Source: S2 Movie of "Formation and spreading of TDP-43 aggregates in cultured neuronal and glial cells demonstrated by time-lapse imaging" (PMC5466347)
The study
The authors differentiate a rat neural stem cell line (1464R, from adult brainstem) into neurons and glia with retinoic acid, use adenoviruses to make the cells express human TDP-43, a protein linked to ALS and frontotemporal lobar degeneration, and follow living cells by time-lapse fluorescence microscopy.

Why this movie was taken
It is the proteasome-inhibited condition; a companion movie shows transduced cells without the inhibitor. Neurons derived from the 1464RTBB3pEGFP line express EGFP from the tubulin beta III promoter (green, marks neurons). Two days before filming they were transduced with both DsRed-tagged full-length wild-type TDP-43 and a DsRed-tagged C-terminal fragment (residues 208-414); both are red, so they cannot be told apart. Medium with 0.5 µM MG-132, a proteasome inhibitor, was added just before imaging. Single merged panel, DeltaVision microscope, images deconvolved. One image every 15 min; printed clock runs from 0 to about 62 h. Scale bar 15 µm.

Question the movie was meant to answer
With the proteasome inhibited, what happens over time to the amount and location of the red TDP-43 signal, and to the green neurons that carry it?

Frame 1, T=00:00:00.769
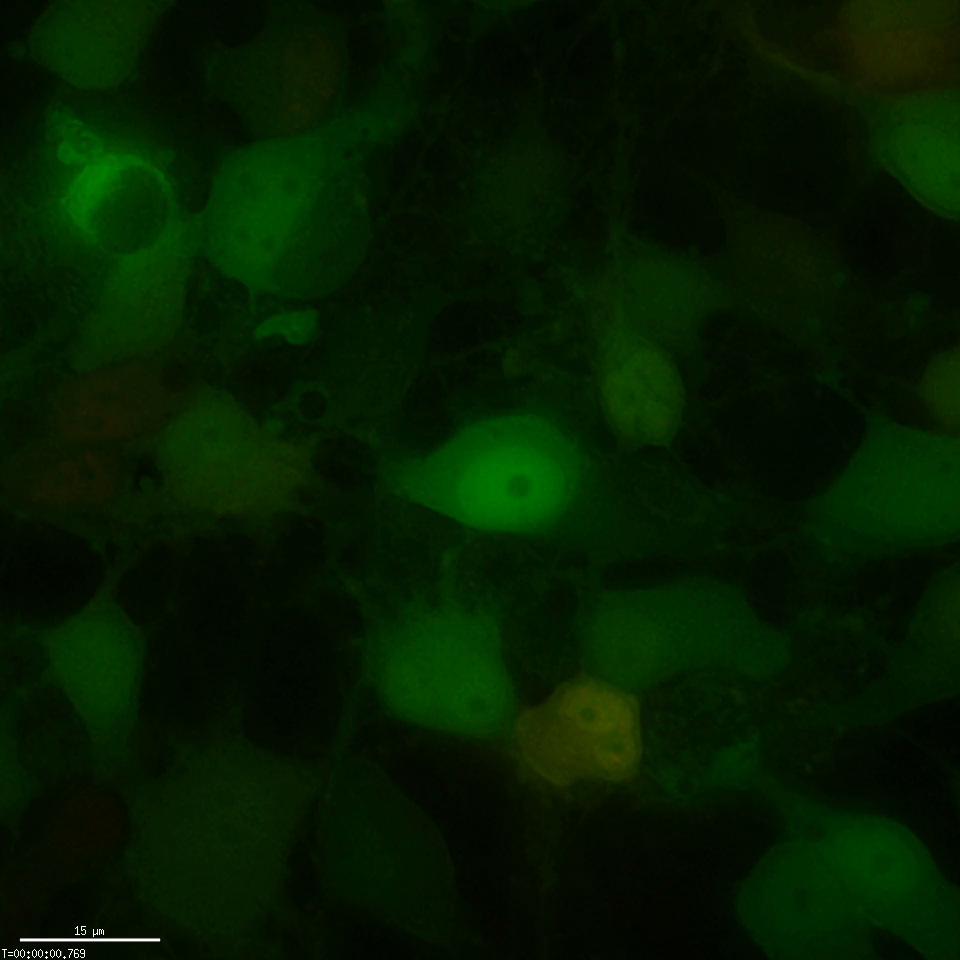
These are neurons derived from adult rat neural stem cells, sharing the culture with cells that lack the reporter and are probably glia. EGFP driven by the tubulin beta III promoter marks the neurons. It fills the somata and nuclei and leaves nucleoli dark, as in the bright central neuron.

Full-length TDP-43 is an RNA-binding protein that shuttles but normally resides mostly in the nucleus, where it regulates splicing and its own mRNA level. The 208-414 fragment lacks the nuclear localization signal but keeps the aggregation-prone glycine-rich tail, so in other cells it tends to collect in the cytoplasm. Proteasomes and autophagy clear both forms. MG-132 blocks the proteasome, testing whether TDP-43 then accumulates, relocates or aggregates, and whether neurons tolerate it.

At the start, two days after transduction, DsRed-TDP-43 is low and diffuse, with no obvious inclusions. The clearest double-positive neuron, below centre, carries it through the soma, apparently more strongly in the nucleus and sparing the nucleoli. A few other cells show only a faint haze, some with little EGFP. Most neurons have smooth, intact somata. One at upper left is wrapped around a large EGFP-poor sphere with vesicles beside it, probably stressed already; MG-132 has had little time to act.

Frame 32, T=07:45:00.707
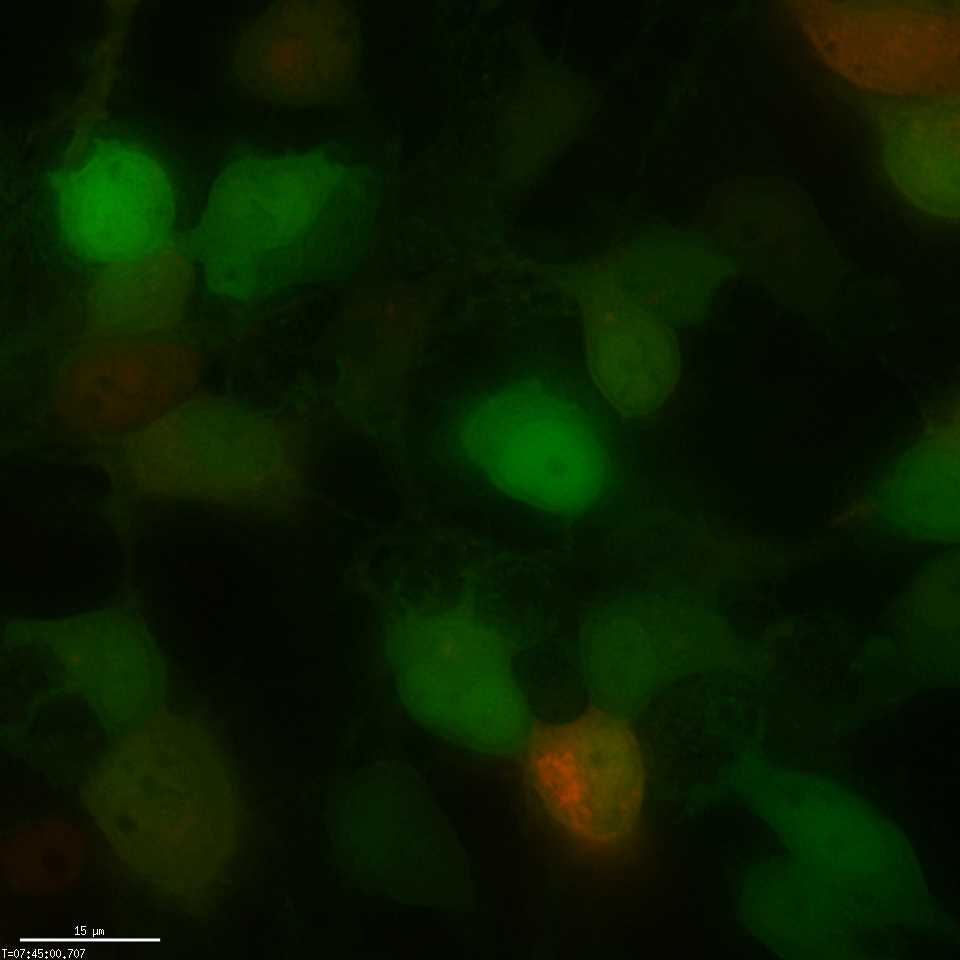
TDP-43 is now building up in the cytoplasm faster than the cells clear it. In the double-positive neuron, a faint focus appears beside the nucleus within the first hour, is distinct by about 1.75 h and grows steadily into a cluster of bright granules by 7.75 h. The nucleus keeps diffuse DsRed-TDP-43 and dark nucleoli, so it has not been emptied. Material collecting on one side of the nucleus suggests aggresome-like delivery along microtubules, though DsRed also resists lysosomal digestion, so packed lysosomes or autophagosomes could look the same. The fragment probably contributes, but the shared tag hides which form it is.

The cell at upper right also brightens, and small specks appear in several neurons, including the granule-bearing cell's neighbour. Proteasome block fits this rise, but continuing viral expression and DsRed maturation would add to it.

Most neurons keep EGFP and intact somata. The upper-left neuron's sphere was gone by 0.5 h; its soma is now round and bright, so its fate remains open.

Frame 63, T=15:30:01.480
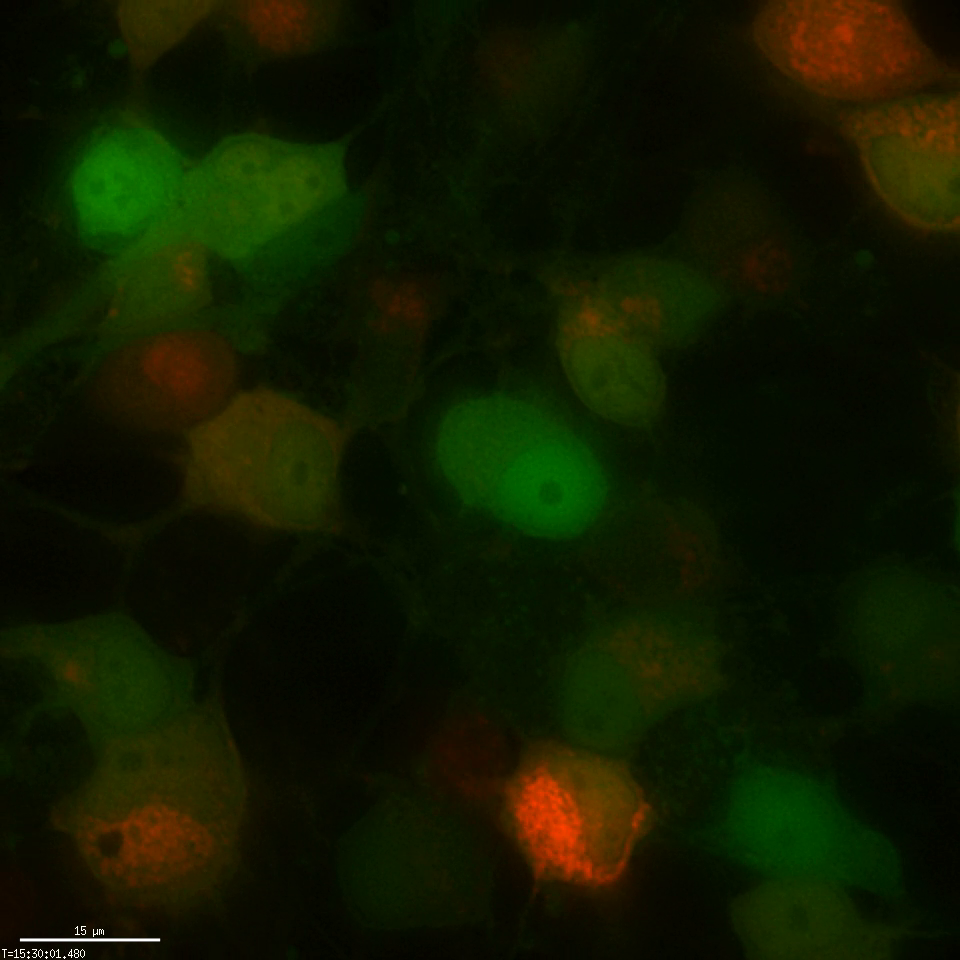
TDP-43 accumulation is spreading from one neuron to many, each at its own pace, as expected if viral dose varies between cells. The large lower-left neuron had mainly diffuse TDP-43; a granular patch is clear by about 9 h and packs beside the nucleus by 12 to 13 h. Similar clusters form in both upper-right cells and the paired neurons right of centre. In the first granule-bearing neuron, the cluster grows denser and extends around the nucleus, which still holds diffuse TDP-43. This repeated juxtanuclear pattern strengthens the case for directed collection, but does not separate aggresomes from lysosomes.

That neuron's left neighbour, carrying only a speck of TDP-43, dies. It shrinks, rounds up and buds small blebs from about 11 h, which resembles apoptosis, then loses its EGFP between 12.25 and 12.5 h. A dim, round DsRed body stays exactly in its place, so the membrane probably ruptured and let soluble EGFP out while some TDP-43 stayed. The heavily loaded neuron survives, so visible load alone does not predict loss. The central neuron, with little DsRed, stays intact, as does the rounded upper-left one.

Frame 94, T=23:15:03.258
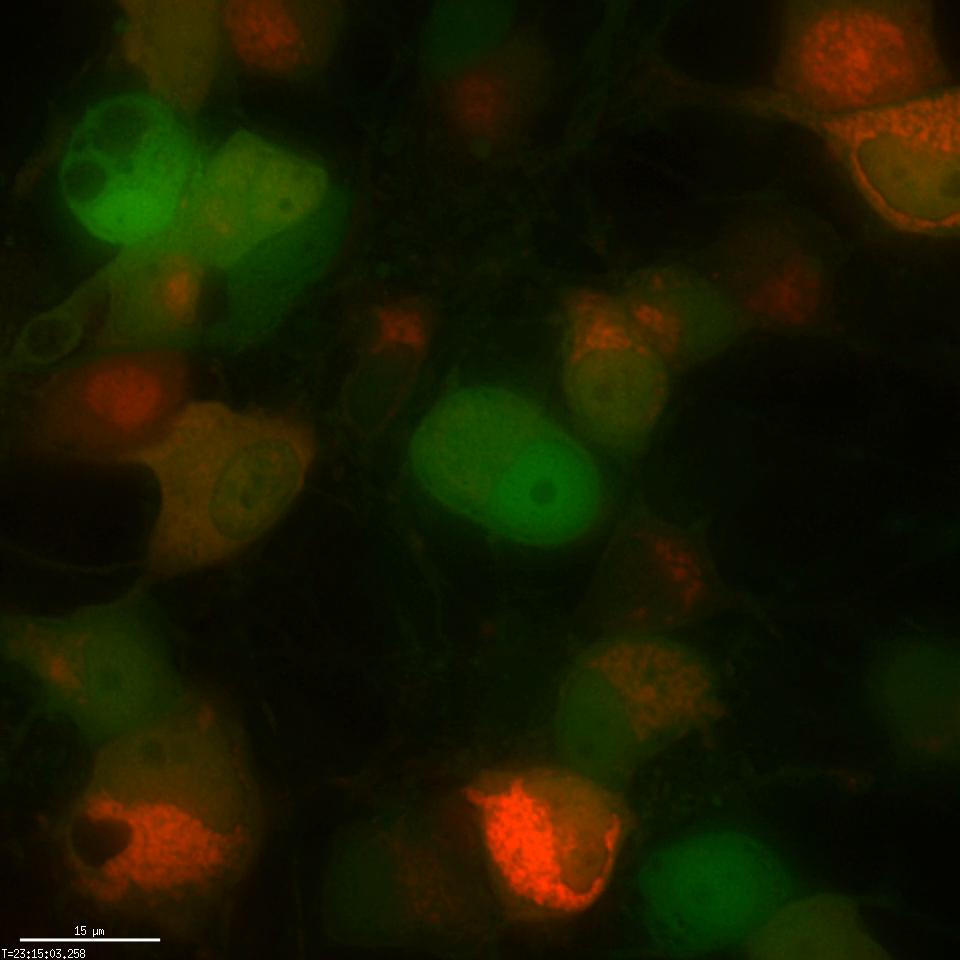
TDP-43 keeps accumulating, and the clusters now fill much of the cytoplasm in the most loaded neurons. In the first granule-bearing neuron and the large lower-left one, granules pack into a dense meshwork against the nucleus; in the lower upper-right neuron they surround it. This texture suggests many small bodies crowded together rather than one compact aggresome, though lysosomes remain possible.

Nuclei differ. The heavily loaded neurons keep clear diffuse nuclear TDP-43, but in the central neuron fine cytoplasmic granules surround a nucleus almost free of DsRed, and the left-centre neuron holds less in its nucleus than in its brightening, mostly diffuse cytoplasm. Accumulation is therefore mainly cytoplasmic and need not begin with a nuclear pool.

A second response is vacuolation. The lower-left neuron's dark cavity enlarges, and the rounded upper-left neuron, with little DsRed, develops large EGFP-free vacuoles from about 19.5 h. In cancer cells, proteasome inhibitors combined with calcium-disturbing drugs swell the ER into vacuoles [PMC7873879], so MG-132 may act here without heavy TDP-43, but this neuron looked stressed at the start. Neither has lost its EGFP, and the heavily loaded neuron survives.

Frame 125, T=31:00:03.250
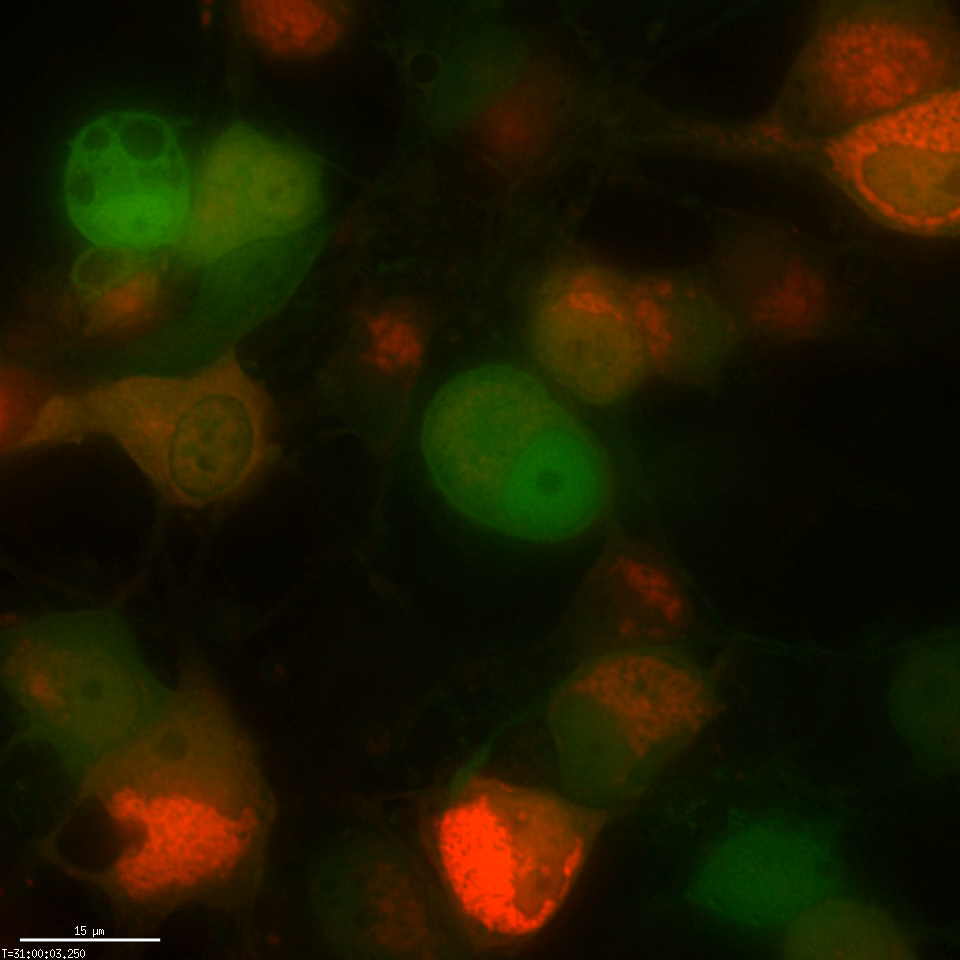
The loaded neurons are now consolidating TDP-43 more than forming new inclusions. In the first granule-bearing neuron, the ragged meshwork draws into a denser, rounder mass against the nucleus while smaller deposits stay on the far side; the lower-left neuron packs its cluster similarly. This fits continued inward transport and crowding, though saturated DsRed hides further accumulation. Diffuse TDP-43 also appears to rise in both somata, so sequestration is probably not keeping up with supply. The lower upper-right neuron thickens its perinuclear shell, and specks now lie along the adjoining process, so TDP-43 may reach neurites.

The left-centre neuron narrows around its nucleus and keeps a process, still without a large inclusion. Shape change therefore need not follow aggregation; it could be migration or stress. The rounded upper-left neuron reshapes its vacuoles, from one dominant cavity to several, while retaining EGFP. A dim double-positive cell at the upper edge disappears from view, by departure or death, but the most heavily loaded neurons survive.

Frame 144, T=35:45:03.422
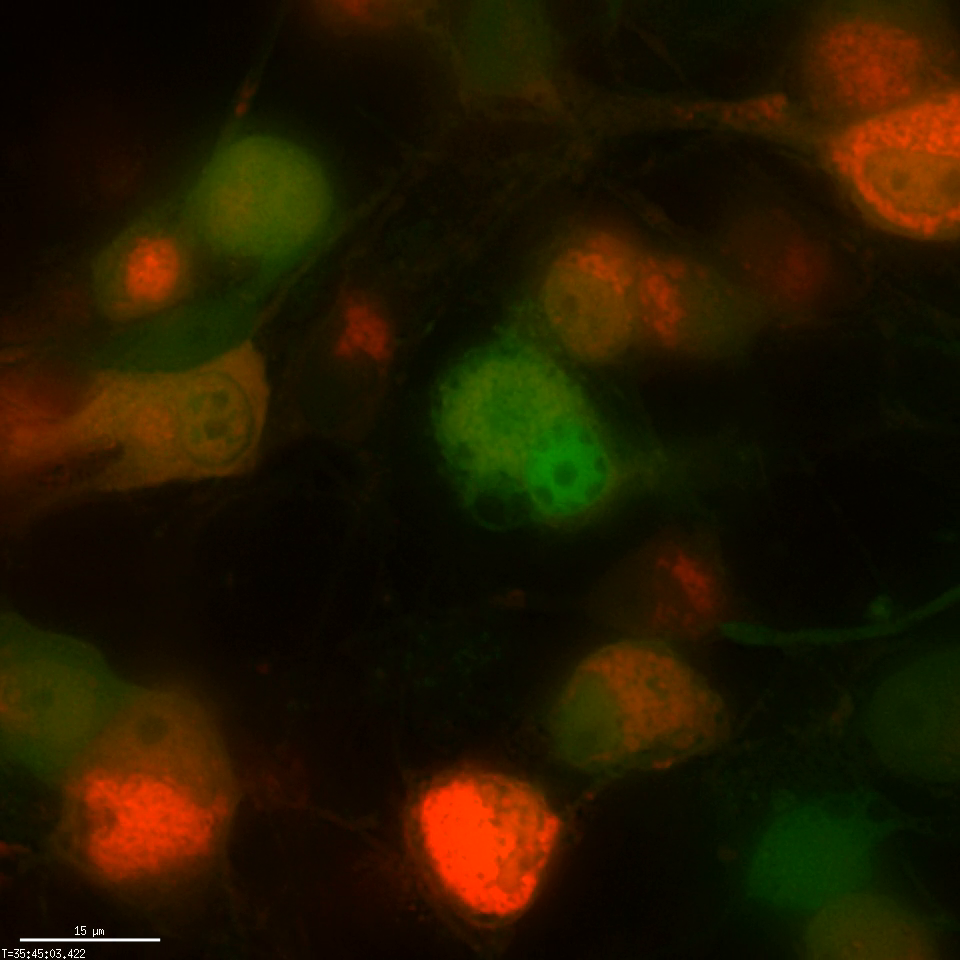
Two neurons with modest TDP-43 now fail, while the most heavily loaded ones persist. In the rounded upper-left neuron, vacuoles enlarge and squeeze the EGFP-filled cytoplasm into a bright remnant by 34.25 h. At 35 h the vacuoles collapse and EGFP spreads through a swollen, dimmer cell, which is only a blur by 35.5 h and then gone. This suggests rupture of vacuoles and then of the outer membrane, though detachment could finish the process.

The central neuron, intact for over 30 h, forms small vacuoles at its edge by about 34 h. Between 35.25 and 35.5 h its nucleus and soma shrink abruptly, its cytoplasm turns ragged and EGFP becomes more concentrated. It carries only fine TDP-43 granules in the cytoplasm and little in the nucleus, so a dense inclusion is not required for failure. Prolonged proteasome block may be toxic by itself, but its TDP-43 could contribute.

In the first granule-bearing neuron, TDP-43 fills most of a rounder soma and obscures the nucleus. A compact deposit sharpens below the lost neuron, partly perhaps by moving into focus. The lower-left neuron's cavity shrinks and the left-centre neuron broadens again, so neither change committed those cells to death.

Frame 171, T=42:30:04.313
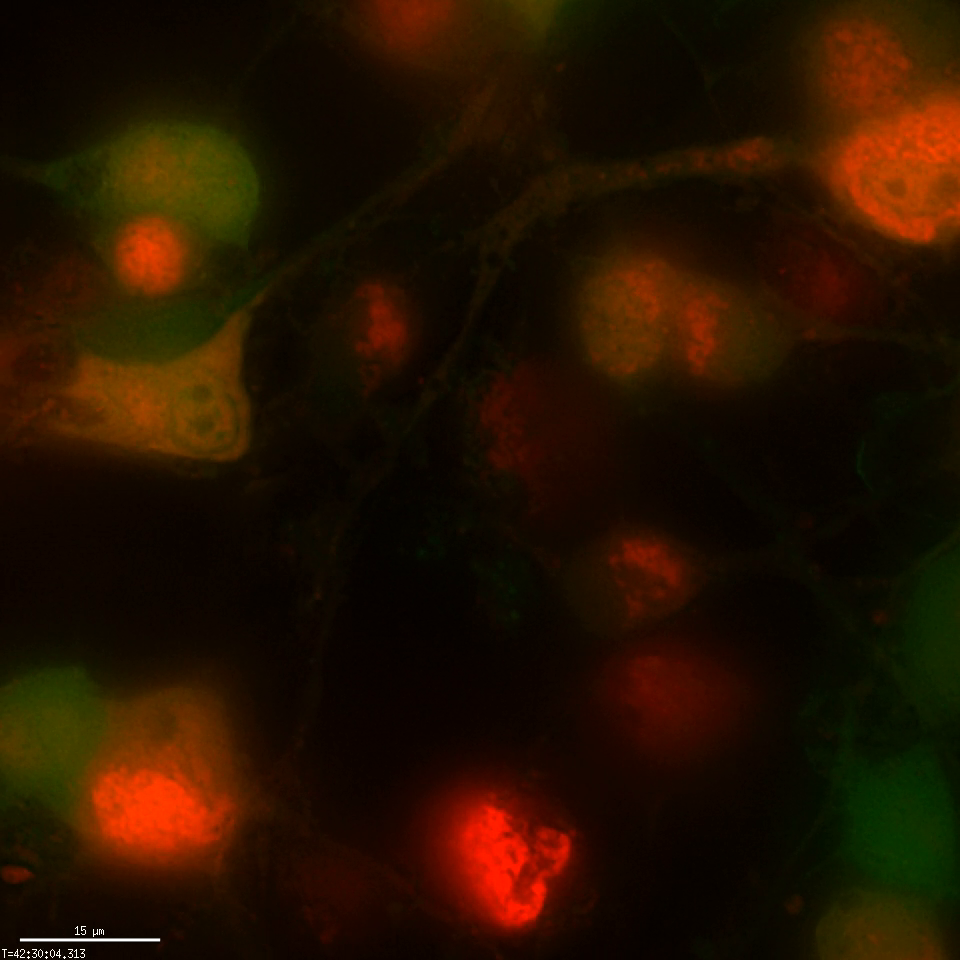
Four cells now lose membrane integrity, including the most heavily loaded neuron, so a large TDP-43 deposit did not prevent its death. The first granule-bearing neuron bulges on one side by 37.5 h and loses its EGFP within the next 15 minutes, leaving a clumped DsRed-TDP-43 mass that persists to 42.5 h. Its neighbour just above rounds up and loses EGFP more slowly, between about 37 and 40 h, leaving a blurred DsRed body. Soluble EGFP probably escapes through a ruptured membrane, while aggregated or vesicle-held TDP-43 stays behind.

The central neuron fails in two steps: it swells and its nucleus loses definition while EGFP slowly declines, then the rest is lost between about 38.75 and 39.5 h. A granular DsRed ghost with a dark nuclear gap remains, so its death is weak evidence for MG-132 toxicity alone. A dim cell beside the paired neurons, carrying a small TDP-43 cluster, abruptly loses its faint EGFP between 41.5 and 41.75 h.

The lower-left and upper-right neurons still hold EGFP and dense TDP-43, with granules persisting along the upper-right process. The left-centre neuron survives with mostly diffuse TDP-43, though its nuclear outline becomes folded. Load and fate remain loosely linked.

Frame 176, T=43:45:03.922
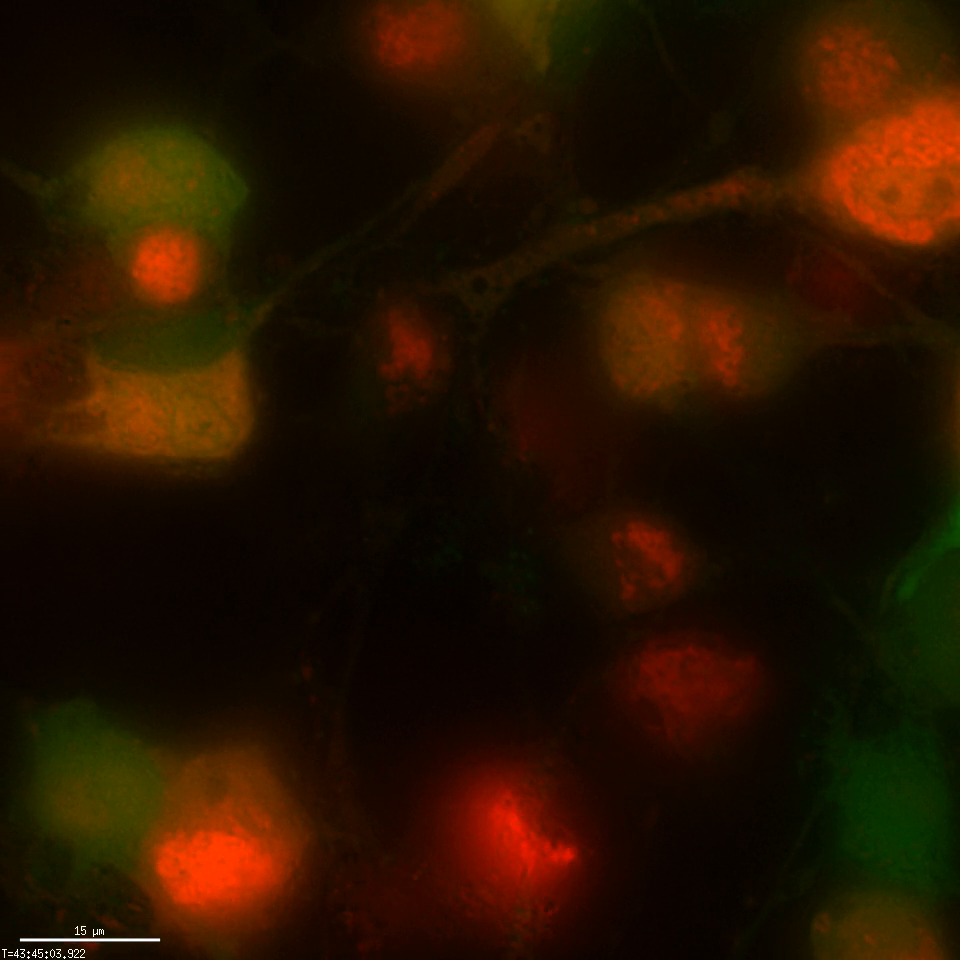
Little new TDP-43 redistribution occurs here; the dead cells' remains change more than the survivors do. The first granule-bearing neuron's TDP-43 mass loses its sharp lobes over the hour and ends as a blurred glow with one small bright edge. The remnant is probably lifting or turning out of focus, so this is not evidence that TDP-43 is being dissolved. The central neuron's granular ghost also fades, while its dead neighbour's body sharpens into an angular, ragged mass that still holds DsRed more than three hours after losing EGFP.

The lower-left neuron shifts several micrometres along with the EGFP neuron beside it, keeping its cluster pressed against the dimmer nucleus. Joint movement suggests passive pulling by a shared substrate more than active migration. It still holds EGFP, so its membrane is probably intact.

A vacuole becomes distinct where the upper-right process branches, and the branch beyond looks fainter. This may be early neurite damage, though the soma remains densely loaded and intact.

